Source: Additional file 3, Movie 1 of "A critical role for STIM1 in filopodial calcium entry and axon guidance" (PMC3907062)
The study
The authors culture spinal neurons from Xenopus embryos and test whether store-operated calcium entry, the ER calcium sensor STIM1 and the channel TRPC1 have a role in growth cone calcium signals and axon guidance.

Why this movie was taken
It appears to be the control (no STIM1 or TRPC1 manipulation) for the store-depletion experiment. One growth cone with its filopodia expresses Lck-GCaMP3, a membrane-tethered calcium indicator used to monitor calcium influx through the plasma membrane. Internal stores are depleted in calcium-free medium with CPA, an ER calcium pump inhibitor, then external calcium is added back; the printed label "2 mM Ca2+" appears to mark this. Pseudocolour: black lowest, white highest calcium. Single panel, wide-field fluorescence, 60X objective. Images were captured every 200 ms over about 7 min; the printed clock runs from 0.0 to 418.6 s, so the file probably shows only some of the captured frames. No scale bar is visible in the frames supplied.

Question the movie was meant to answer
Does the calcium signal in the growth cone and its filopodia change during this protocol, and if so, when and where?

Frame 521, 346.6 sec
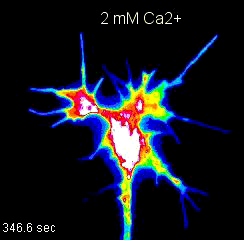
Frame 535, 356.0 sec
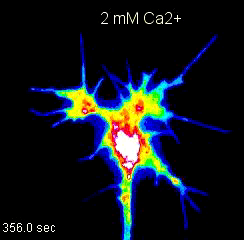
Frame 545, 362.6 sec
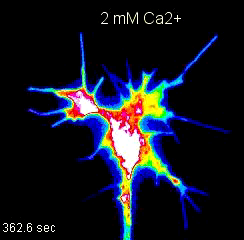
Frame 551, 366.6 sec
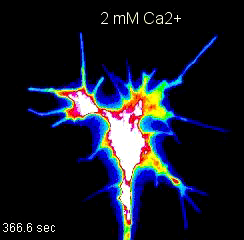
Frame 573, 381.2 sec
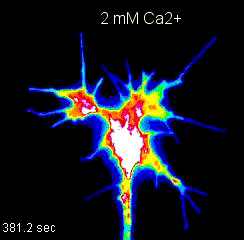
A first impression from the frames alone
A distant filopodium fires outer half first, twice, nearly in step with the opposite lobe. Seen: its outer half brightens at 344.0 s and again at 358.6 s as the left lobe climbs or restarts (357.2 s), before its whole shaft brightens. Its own nearby lobe edge stays moderate and neighbouring filopodia stay dim. It starts dimming from about 370 s, outer half first, before the core falls. Inference: calcium diffusing from the core should arrive base first, so a fast non-diffusing signal such as a small depolarisation could trigger independent entry in a few channel-rich filopodia. Alternative: both places respond to a shared extracellular or mechanical input.

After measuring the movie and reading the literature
One far filopodium brightens outer half first, twice
In one growth cone, after calcium was returned, one long finger on the right brightened twice with its outer part ahead of its base, within about a second of a calcium rise in the opposite lobe, while the five other right-side and central fingers measured changed little; what links the two sides is untested.

The tests that would settle the cause, voltage imaging, channel block and the original 200 ms frames, could not be run, so the trigger is unknown.

What is seen concerns one filopodium and two bouts. The long upper-right filopodium brightens more in its outer part than at its base in 2 of 2 bouts. At 343.9 s the tip third goes from 0.42 to 0.79 and the base from 0.61 to 0.69. At 358.6 s the tip goes from 0.54 to 1.04 with the base flat; the base follows one 1.33 s sample later. A clear lead is therefore present in 1 of 2 bouts; in the first the base also steps (4.9 SD), and over the whole period tip and base changes correlate best at zero lag. The tip fades about 7 s before the base and 11-12 s before the left lobe and core. Five other right-side and central filopodia change little, which excludes lamp flicker, and the base compression block was being updated.

The near-coincidence with the left lobe is there, but loose. The correlation peaks at zero lag, yet the lobe starts one sample earlier in both bouts, and only 4 of its 16 steps after 300 s match a right-tip step. The upper-left filopodium steps with the right tip at 343.9 and 346.6 s, lags by one sample in the second bout, and fired alone at 258.6 s. The right lobe also steps, so the right side is not a bystander.

Outer-first firing is not a rule. At 358.6 s it holds in 1 of 6 responding filopodia. In Movie 7, 9 of 17 onsets are largest at the tip, 6 mid-shaft and 2 at the base; in Movie 4, 4 of 10 steps are tip-led, all in one filopodium, and 4 are base-led. The STIM1 and TRPC1 movies were viewed but not measured.

Calcium diffusing from the core should fill the base first, and in the second bout it does not. Local entry in the outer shaft is the best reading, at about 65%. The source paper already reports the tip as the main entry site (Fig 4G), so this part is ordinary. A shared fast trigger stands at about 35%: coincidence exceeds local jitter only modestly (5 vs 1.85, p=0.035) on regions picked afterwards, and Movie 7 shows an excess before netrin but none after.

Fig 3B plots the late joint rise for another filopodium and the centre of this cell, not for this filopodium. What remains new is that small, unplotted detail.

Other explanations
For what sets the shared timing (sum to about 100%):
1. Independent or loosely linked local entries coinciding in a busy period, 30%. For: two bouts; 4 of 16 left-lobe steps matched; upper-left filopodium alone at 258.6 s. Against: local-jitter test 5 vs 1.85, p=0.035 same frame; 11 vs 5.3, p=0.013 at +/-1 sample, but pooled and with regions chosen after viewing.
2. Small depolarisation opening channels in some filopodia, 25%. For: near-simultaneous steps in both tips and both lobes at 343.9 s. Against: never measured; five filopodia little changed; order differs in bout 2.
3. Fast spread inside the growth cone, with the thin base under-reported, 25%. For: left lobe starts one sample earlier in both bouts; right lobe steps at the same time; base steps in bout 1; base in a separate compression block. Against: base flat in bout 2.
4. Shared bath or mechanical input, 10%. For: several places at once. Against: label appears about 200 s earlier; five filopodia little changed.
5. Codec, focus or lamp artefact, 10%. For: lossy colour-coded video; focus not tested separately. Against: a check and the unchanged filopodia.

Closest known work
Nearest, opened: PMC3907062 (source). Same: same movie; tip as main initiation site, with kymographs; late joint rise plotted for another filopodium and the centre. Left as new: outer-first firing of this unplotted filopodium during the global rise, one filopodium and two bouts. PMC9414478 (opened by passages): same CPA/re-addition protocol, filopodia prevalence and slow cell calcium; no within-filopodium timing found. PMC3240390 (opened by passages): membrane potential shifts in Xenopus spinal growth cones; no filopodial calcium found. Gomez/Robles work on filopodial transients: known to me, not found in the searches, not read.

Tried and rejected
Frozen compression block as cause of the late base: rejected for bout 2. Lamp flicker: rejected (five filopodia little changed). Circular-shift tests (Movie 7 p=0.002) are too lenient for clustered activity and are not relied on; local jitter used instead. A general outer-first rule: rejected, as most responders in bout 2 and 4 of 10 Movie 4 steps do not show it. My earlier 85% and 55% likelihoods were too high and inconsistent with the rivals; lowered.

